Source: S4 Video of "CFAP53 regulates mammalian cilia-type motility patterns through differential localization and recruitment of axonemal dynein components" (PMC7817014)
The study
The authors made Cfap53 knockout mice (exon 2 deleted, or exons 2 to 8) with CRISPR-Cas9 and compared different types of motile cilia, including embryonic node (9+0) cilia and tracheal and brain ependymal (9+2) cilia, with those of control mice.

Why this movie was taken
It is part of the description of ciliary motion, and is the source of the brain ventricle waveforms drawn in the paper. Brain tissue was placed in high-glucose DMEM and filmed at 25°C with a high-speed CMOS camera. The images are greyscale; no fluorescent marker is described. Left panel: Cfap53+/+; right panel: Cfap53-/-. The caption gives 200 frames/s for 0.75 s (the methods say 500 frames/s for ependymal cilia), so playback is probably slowed. Black lines are added by the authors: the shape of a cilium, superimposed on the last beat. No scale bar or clock is visible in the frames supplied.

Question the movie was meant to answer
How do brain ventricle cilia behave in mice with and without CFAP53, and does their motion differ?

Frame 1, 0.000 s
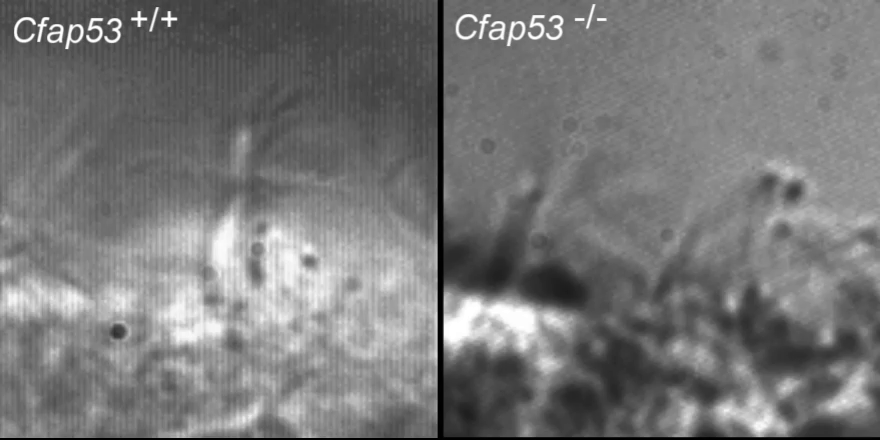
This is the ependyma, the epithelium that lines the brain ventricles, seen edge-on with its apical surface facing the fluid. Each mature multiciliated ependymal cell carries a tuft of motile 9+2 cilia: nine doublet microtubules around a central pair. Outer and inner dynein arms use ATP to slide neighbouring doublets, and anchoring at the basal body together with elastic links turns sliding into bending. A fast, fairly straight power stroke and a curled recovery stroke then push cerebrospinal fluid along the wall. In other work, CFAP53 has been placed inside the doublet microtubules and linked to the docking of outer dynein arms, so losing it could weaken the motor or change how bends form. The two panels test whether 9+2 ependymal cilia depend on it.

Both genotypes have built cilia. In the control, fine shafts rise from a domed apical surface into the lumen, and in the knockout, slender shafts project obliquely from the tissue edge, some grouped like a tuft. So loss of CFAP53 has not abolished ciliogenesis here. The shafts are unlabelled and partly out of focus, so their lengths cannot be compared reliably, and a single instant cannot show whether either set is beating, or how fast or widely.

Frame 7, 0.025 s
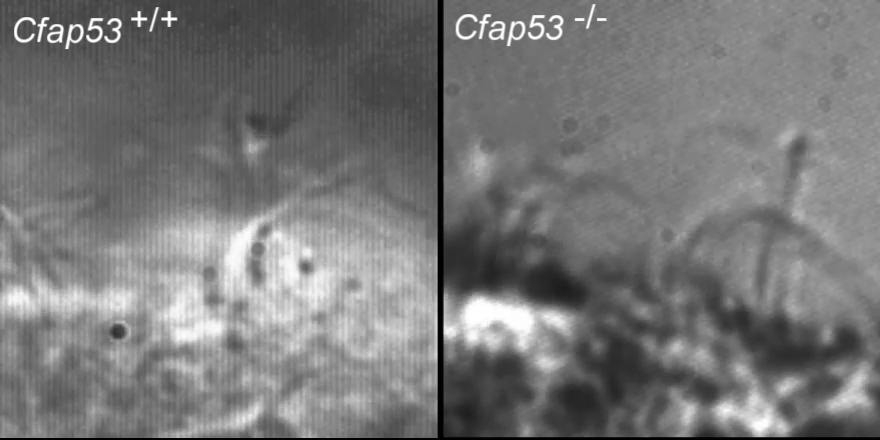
Cilia lacking CFAP53 can move: at the right-hand tuft of the knockout, shafts that were bunched with their tips close together sweep and separate within about 0.025 s. The middle of this movement blurs, then one shaft stands nearly straight into the lumen while another arches across it, so neighbouring cilia are in different phases or lie at different depths. The tuft farther along the edge also changes shape. Bending this fast and this large in fixed-base shafts points to active doublet sliding rather than drift, so dynein force survives here, probably from inner arms, retained outer arms, or both.

The control cilia move too, but more gradually in this interval: the shaft above the domed surface bows over at its base and its outer part bends sharply. That could be a slower phase of the beat, such as recovery or reversal. With less than a clear full cycle seen, neither frequency nor amplitude can yet be compared between genotypes.

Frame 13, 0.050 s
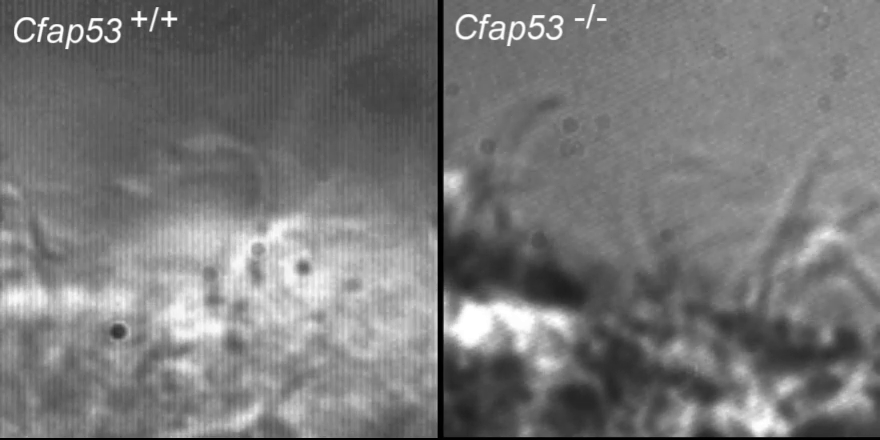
Knockout cilia keep bending actively in both tufts, so the earlier sweep was not a single twitch. In the right-hand tuft the upright shaft holds nearly straight, then bends and blurs. Straight shafts leaning farther along the edge follow, with a curled one beside them. In the other tuft, low-arched shafts give way to ones standing tall with only the outer part curved. Straight and curled shapes side by side suggest that local doublet sliding still switches sides and that bends still travel along the axoneme, although crossing shafts make it hard to follow one cilium.

The control speeds up as well: the sharply bent outer shaft opens into a long, leaning one, fades, and an oppositely curved arc then appears over the dome. This fits reversal into a new stroke, and supports reading its earlier slowness as a phase of the beat. The genotypes therefore differ less than that interval suggested, but neither has shown a clear full cycle, so frequency and amplitude remain open.

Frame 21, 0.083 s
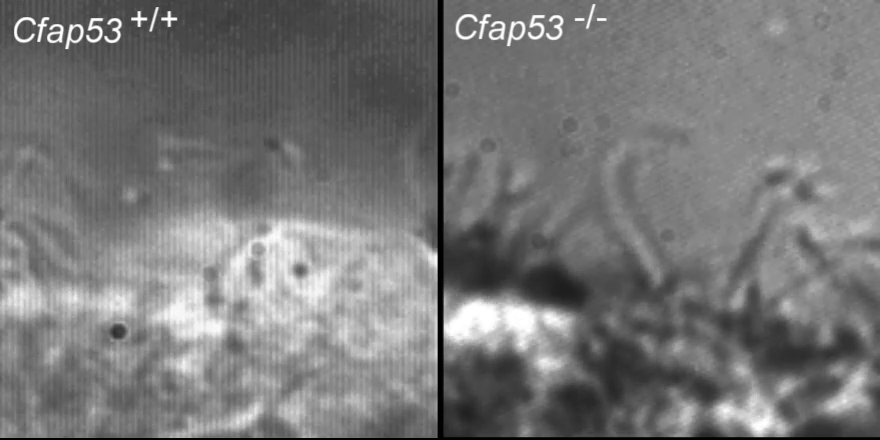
Cilia lacking CFAP53 still bend base-first and pass bends outward. Between the two knockout tufts, a low shaft leaning toward the right-hand tuft (0.067-0.071 s) and a paler one leaning the other way rise from almost the same place, so neighbours here are at different phases. By 0.083 s the second shaft stands out. Its lower part is nearly straight and leans away from the right-hand tuft, while its outer part hooks back. The base leads and the tip trails, as expected if doublet sliding switches sides near the base first. In the right-hand tuft, curvature that starts low in an upright shaft appears progressively higher until only the tip is hooked, which supports base-to-tip bend travel, although shafts overlap. The remaining dyneins, probably inner arms with or without some outer arms, can evidently drive this.

The control arc over the dome flattens by 0.067 s, then barely changes, while neighbouring shafts bend more gradually. This could be another slow phase or a pause near reversal. Without a full matched cycle, the knockout's larger movement here does not show that it beats faster.

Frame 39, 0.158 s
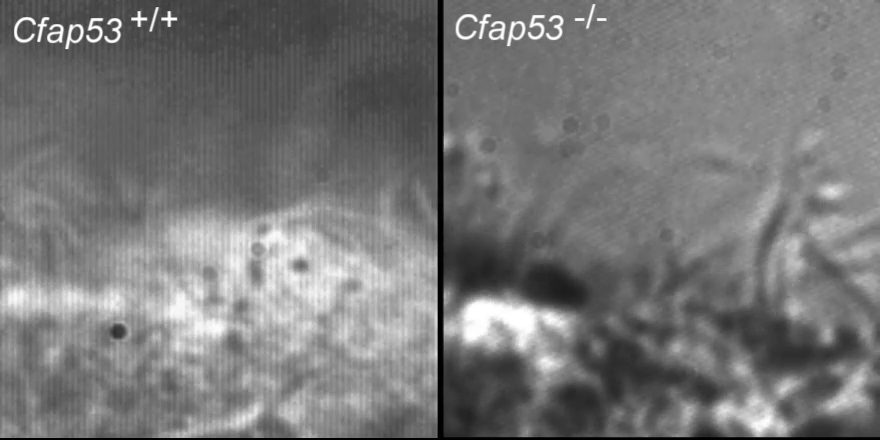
Cilia without CFAP53 not only swing back and forth but repeat their stroke. In the right-hand tuft, the upright shaft crossing a low arch that was seen at 0.025 s comes back at 0.113 s, so one cycle takes about 0.085 s by these labels. Between the two tufts, the shaft that leaned away from the right-hand tuft with a hooked tip swings up through a blur, and by 0.121 s a long curved shaft leans toward that tuft. If it is the same cilium, this one-way stroke took about 0.04 s, roughly half a cycle, though crossing neighbours and the uncertain recording rate make that figure tentative.

Knockout cilia have slow phases too. In the right-hand tuft, a gently curved shaft changes little from 0.146 to 0.158 s, becoming S-shaped as its base straightens upright, probably because doublet sliding is switching sides at the base while the older bend persists above.

The control's apparent pause ends: by 0.108 s a shaft stands nearly upright over the dome, then fades, while others lie curved along its flank by 0.158 s. This fits a low recovery posture, or shafts leaving focus. Both genotypes therefore alternate fast and slow phases; without a repeated control posture, any difference in rate remains unresolved.

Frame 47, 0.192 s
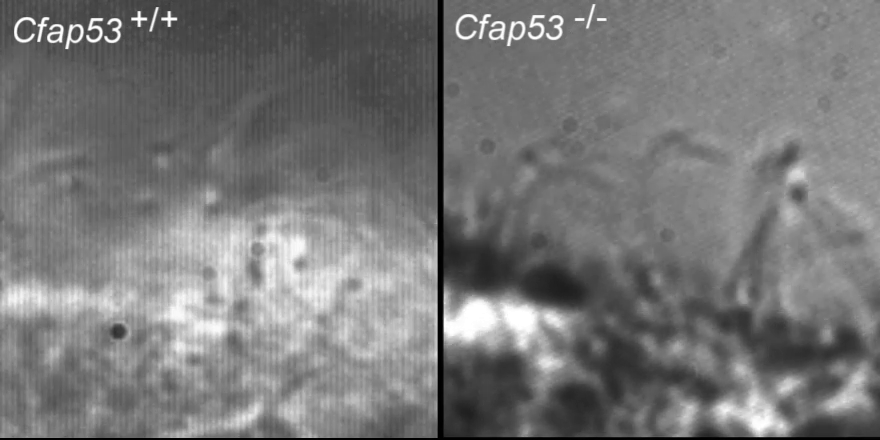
Cilia of both genotypes are still cycling between low, curled postures and extended ones, so the control's low phase was temporary. A long control shaft curves high above the dome by 0.171 s, then changes gradually until it leans into the lumen with a bend low on its visible part. Its base is hidden, so it could be a shaft rising from the flank or a neighbour moving into focus.

Between the knockout tufts, shafts leaning toward the right-hand tuft become low arches, and by 0.188 s one leans the opposite way. A similar lean was seen near 0.083 s, so this group may cycle in about 0.1 s, though overlap makes the match uncertain. In the right-hand tuft, the S-shaped shaft gives way to an upright one with a hooked tip, then to nearly straight, leaning shafts by 0.196 s, about 0.085 s after the previous upright posture. Compact dark tips probably mark ends bending along the viewing axis, so the beat may not be perfectly flat; in rat ependyma the stroke leaves its plane by only about 12 degrees to each side (PMC3555703).

Doublet sliding without CFAP53 therefore sustains repeated, wide bending at a steady pace; the control's slower changes here do not establish a difference in frequency.

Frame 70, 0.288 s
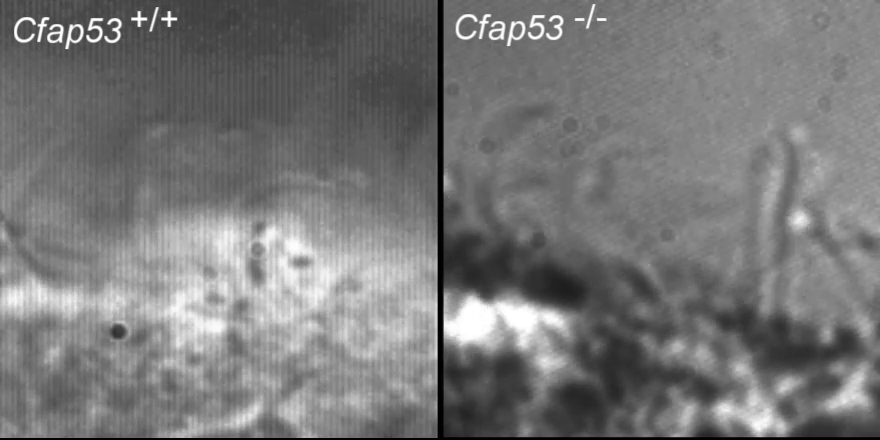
Knockout cilia repeat a recognisable beat sequence in the right-hand tuft, which makes the case for a sustained cycle stronger than the overlapping sweeps between the tufts did. Leaning shafts with compact tips give way to low arches, then to an upright shaft with its outer part bent over. At 0.250-0.254 s this shaft ends in a compact, hooked tip, as it did near 0.167 s, and after a blurred phase tall, nearly straight shafts stand there by 0.288 s, about 0.09 s after the tall posture of 0.196 s. Both matches give a cycle of about 0.085 s, the same as the first one seen. Doublet sliding without CFAP53 therefore reverses and restarts regularly.

The control's long shaft stays fairly straight as it tilts lower over the dome by 0.225 s, then breaks up into faint, shallow arcs, while curved shafts come to lie low beside the dome. This fits a stroke giving way to recovery. No clear return follows, so the control may be slower here, but shafts leaving focus could hide one.

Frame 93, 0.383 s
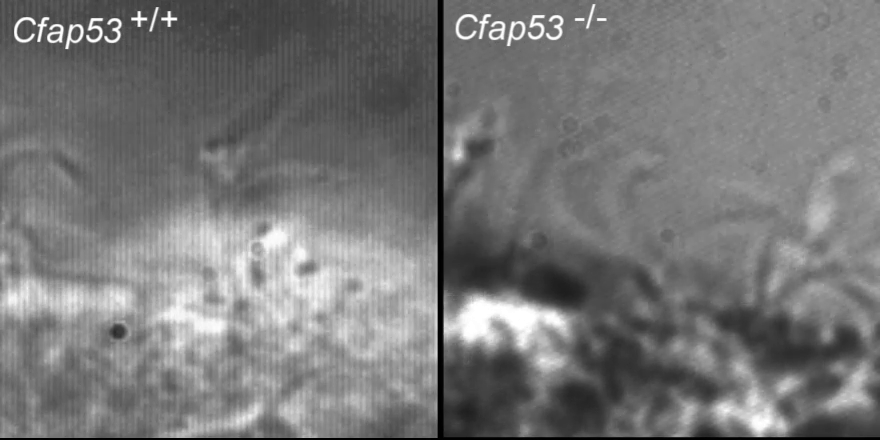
Cilia lacking CFAP53 complete another cycle, and as a group the right-hand tuft drops faster than it rises again. Tall shafts fall into a low lean away from the other tuft within about 0.016 s. They then return more slowly: low arches give way to upright bases with the outer parts still bent over (0.350 s), then to tall, nearly straight shafts (0.362-0.367 s), before another fast drop. Tall to tall takes about 0.08 s, in line with the 0.085 s of earlier cycles. These unequal halves may be the power and recovery strokes, though overlapping shafts and a short, late part of the swing could exaggerate the contrast. The base straightens before the tip, so doublet sliding probably still switches in base-to-tip order. Compact tips alternate between bright and dark, probably by crossing focus, which supports a beat that is not perfectly flat.

The control now shows the return missing earlier. Beside the dome, low shafts straighten and then arch, and by 0.383 s a long shaft leans above the dome. Its previous extended phase was near 0.18 s, hinting at a slower cycle, but unseen strokes or different cilia could explain the gap.

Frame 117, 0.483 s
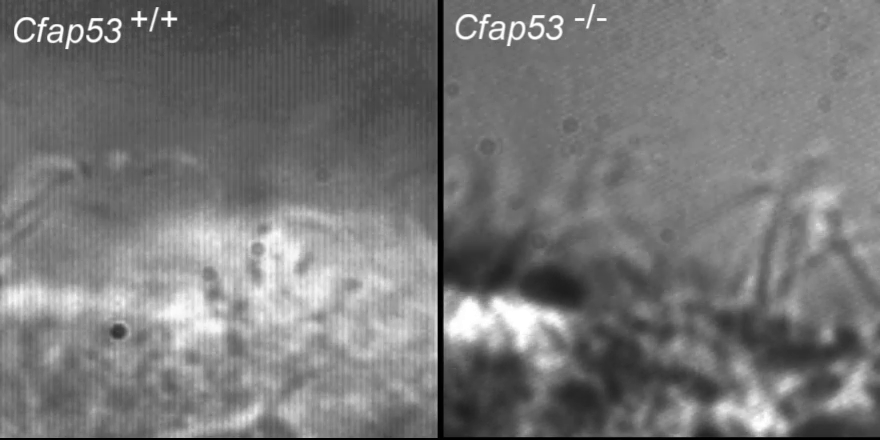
Cilia lacking CFAP53 keep cycling at the earlier pace. In the right-hand tuft, grouped shafts leaning away from the other tuft under a compact bright tip (0.400 s) give way to an upright shaft with a hooked tip, then a blur. At 0.450 s several shafts, some rooted between the tufts, converge under a bright tip, but the posture closest to that of 0.400 s is reached only at 0.483 s. The cycle is therefore about 0.08 s again, so dynein-driven sliding is being sustained without obvious decline.

The control moves through a slower recovery. The long shaft above the dome fades by 0.433 s, while beside the dome cilia flatten near the surface, then rise from 0.450 s with straightening lower parts and outer parts still bent over. This suggests base-to-tip bend travel here too. A low arc on the dome barely changes from 0.450 s. Low postures near 0.29 and 0.43 s hint at a longer control cycle, but different cilia or missed strokes could explain that spacing.

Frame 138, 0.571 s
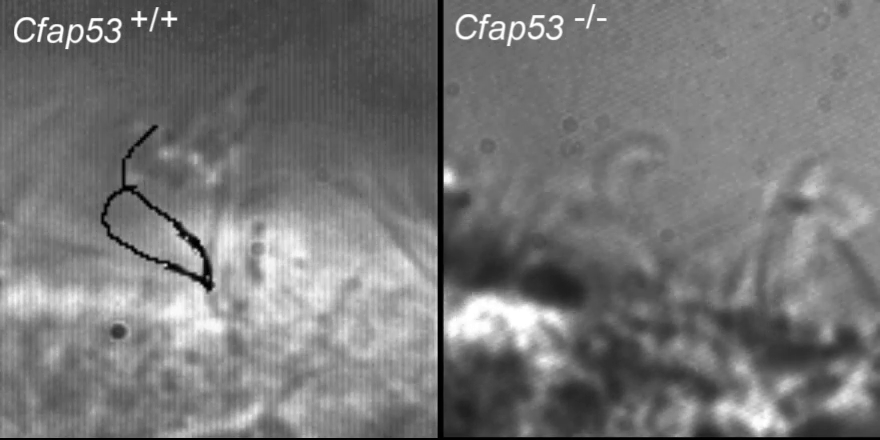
The control now gives its clearest view of how a single cilium beats. The authors trace one cilium on the flank of the dome: at 0.550 s it lies low over the surface with its outer part curled back, and by 0.571 s its lowest part stands up while the sharpest bend sits farther out. This supports base-to-tip bend travel with CFAP53 present, probably as doublet sliding switches sides near the base first. Long shafts extend above the dome again from 0.542 s. With earlier extended phases near 0.18 and 0.38 s, this strengthens the hint of a slower cycle, though missed strokes remain possible.

Knockout cilia complete another round. In the right-hand tuft, tall shafts hook at the tip, arch, then give way to low, leaning shafts, some rooted between the tufts. By 0.571 s the tall posture is back, about 0.085 s after it last stood there, so the tuft holds a steady rhythm near 12 beats per second in label time. Repeated large bending clearly survives without CFAP53.

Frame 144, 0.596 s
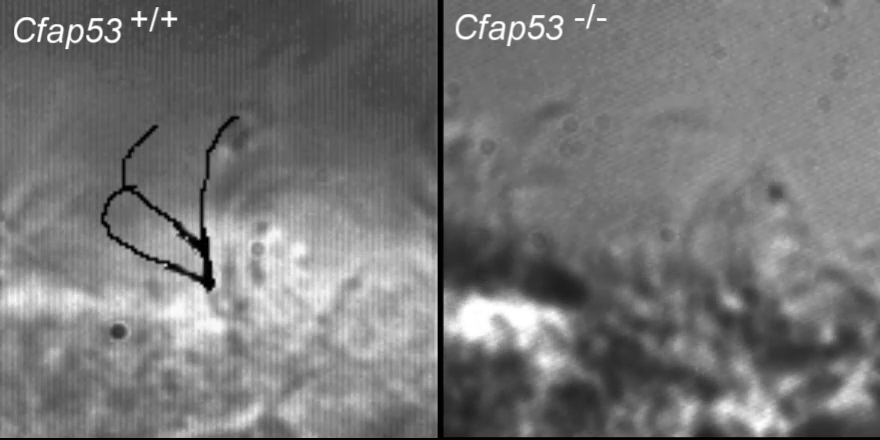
The traced control cilium has moved from recovery toward full extension. From the same base where it lay curled over the flank at 0.550 s, its lower part now stands nearly upright by 0.592 s, with only the outer part still curving toward the dome. Because this is one cilium followed by the authors, it strengthens the case for base-to-tip bend travel: doublet sliding has probably reset the base while the older bend runs out toward the tip. This rise alone takes about 0.04 s, half of the 0.085 s knockout cycle, but the rest of the control cycle is still unseen.

Cilia lacking CFAP53 go through another reversal. In the right-hand tuft, the tall shaft swings upright by 0.583 s and then bows toward the other tuft, while its outer part trails behind, hooked the opposite way. The compact dark tip persists through this swing, again suggesting some out-of-plane bending. Neighbouring cilia in the other tuft extend and then fade, so active bending remains widespread.

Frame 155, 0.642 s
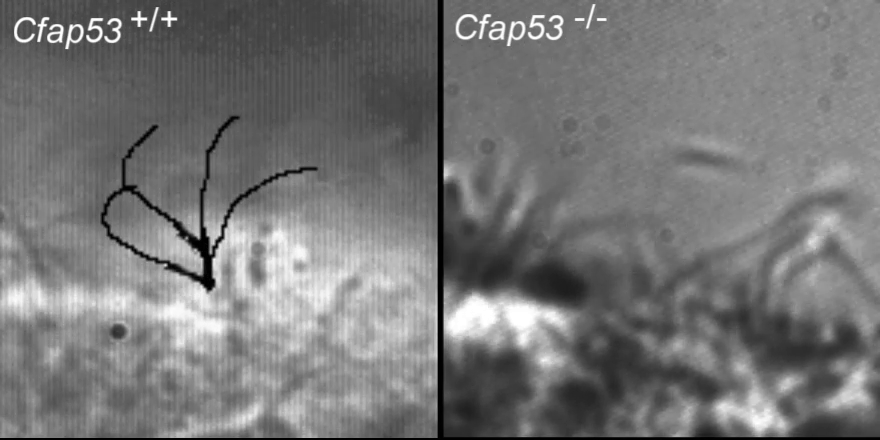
The traced control cilium has carried on from its rise into a swing over the dome. From the same base, its lower part, upright at 0.592 s, leans over the dome by 0.621 s, with its outer part lying almost parallel to the surface. The outermost curve leads toward the dome. The tracing alone does not say whether this stroke is power or recovery, and no reversal has been seen, so the swing may not be over. From curled to this point takes about 0.071 s, with the return still to come, so this control cycle must be clearly longer than that. This fits a slower control, but one cilium cannot establish it.

Cilia lacking CFAP53 drop quickly in the right-hand tuft: a long arc leans away from the other tuft at 0.604 s, and several shafts lie lower by 0.617 s. Change then slows, while a long shaft rooted between the tufts becomes S-shaped by 0.642 s. This repeats the fast-then-slow pattern, probably with new basal sliding beneath an older bend.

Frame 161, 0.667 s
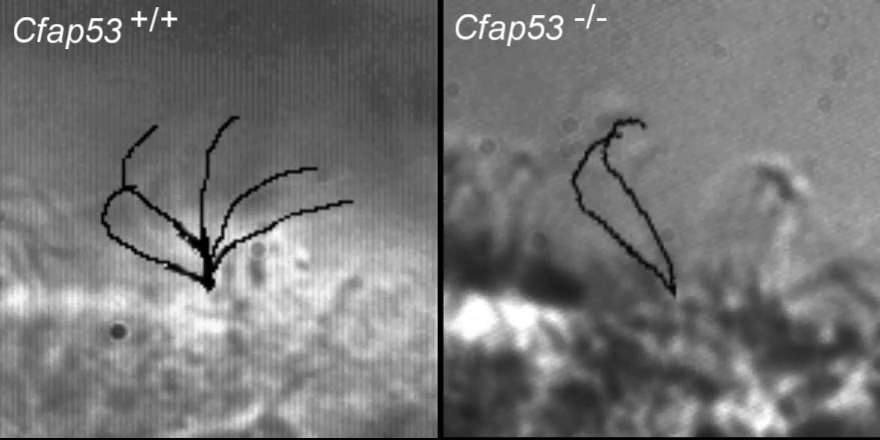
Now that the authors trace a cilium in each genotype, bend travel can be compared in single cilia, and it survives without CFAP53. The traced knockout cilium, rooted between the tufts, leans toward the other tuft at 0.662 s with its outer part hooked back. By 0.667 s its lower part has turned about 20 degrees toward upright, and the hook is confined nearer the tip. The right-hand tuft agrees: arched shafts straighten from the base by 0.658 s, leaving tall ones with hooked tips. Doublet sliding probably resets basally while the older bend moves outward.

The traced control cilium leans lower over the dome and is straighter by 0.650 s, so its swing was still under way at 0.621 s. This one-way swing has taken at least 0.1 s, longer than the whole 0.085 s cycle of the knockout's right-hand tuft. Two traced cilia cannot settle frequency, and the comparison holds only if both panels were recorded at the same rate.

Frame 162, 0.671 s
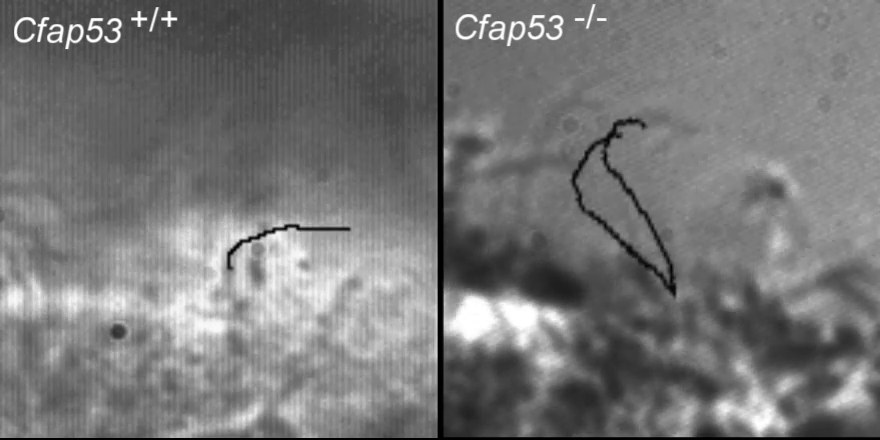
The control cilium has probably finished its swing over the dome and begun the return. The authors clear the earlier outlines and start a new one, which suggests that they treat this as the other half of the beat. In the new outline the lowest visible part stands upright, while the rest bends sharply over and lies nearly flat along the dome. At the end of the swing that lower part sloped toward the dome. This is the shape expected if doublet sliding switches sides near the base before the outer shaft responds. The new outline starts slightly away from the old base, so the true base may be hidden, or this may be a neighbouring cilium. If it is the same one, its half-cycle took between 0.10 and 0.12 s, which again favours a slower control.

Knockout cilia keep moving: faint shafts now extend beside the traced one, and the shaft below the compact tip fades in the right-hand tuft. The unchanged knockout outlines are retained drawings and do not show that the cilium has paused.

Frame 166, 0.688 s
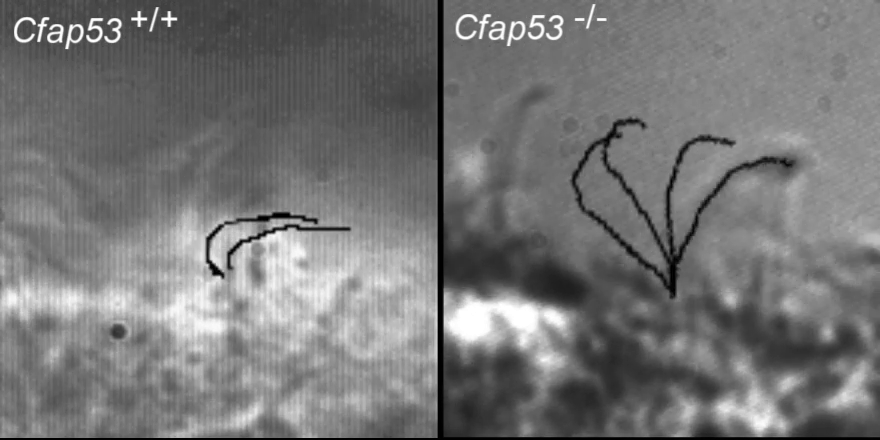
The knockout cilium makes most of a one-way swing from a fixed base, so wide bending survives without CFAP53 in a single traced cilium. It passes upright by 0.675 s and by 0.688 s leans toward the right-hand tuft, about 0.025 s after its first outline. Its outer part stays curved in the direction of travel, and over this interval the outer bend moves little along the shaft, so doublet sliding near the base probably drives most of the swing. This curve is not peculiar to the knockout: the control at the same stage (0.621 s) was bent by about the same amount, near 60 degrees from base to tip. Outward bend travel in this cilium therefore rests mainly on the earlier step from 0.662 to 0.667 s.

The traced control cilium moves less: its lower part bows away from the dome while its outer part draws back, still low over the surface. This supports a curled recovery stroke with new basal bending. The earlier control swing took at least 0.1 s, so the knockout looks faster, but different stroke phases, or recording rates if they differ, could produce that contrast.

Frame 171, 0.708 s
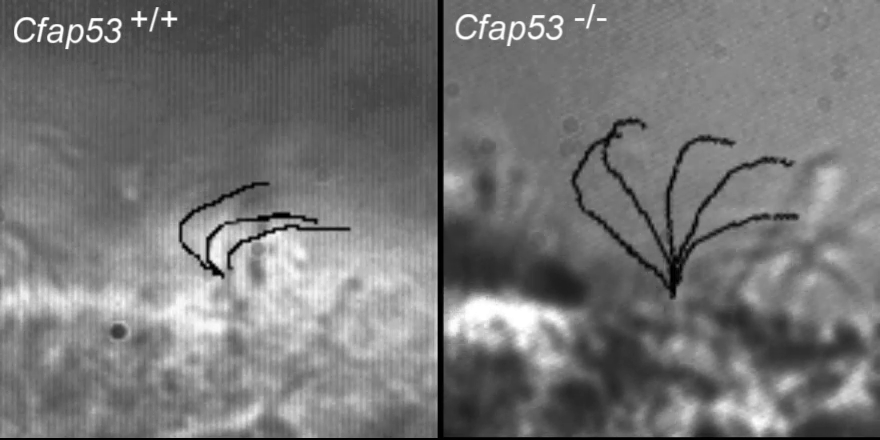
The knockout cilium reaches the far side of its swing. By 0.700 s it has dropped from the same base toward the right-hand tuft, with its outer part nearly parallel to the surface. The swing has taken about 0.038 s, so doublet sliding without CFAP53 can carry one cilium from one side to the other. Its lower half has turned through about 80 degrees, against about 105 degrees for the traced control, so its sweep may be narrower, although a single projection of each cannot establish that. The return has not been traced. In the right-hand tuft, low arched shafts now cross, and a compact tip changes from dark to bright and then lengthens, again consistent with bending through focus.

The traced control cilium continues its return. By 0.700 s its lower part leans farther from the dome, its sharp bend sits farther from the base, and its outer part lifts off the surface. This is probably new basal sliding pushing the bend tipward. With about 0.03 s of return traced and extension not yet reached, a slower control cycle still fits, but one cilium per genotype does not establish it.

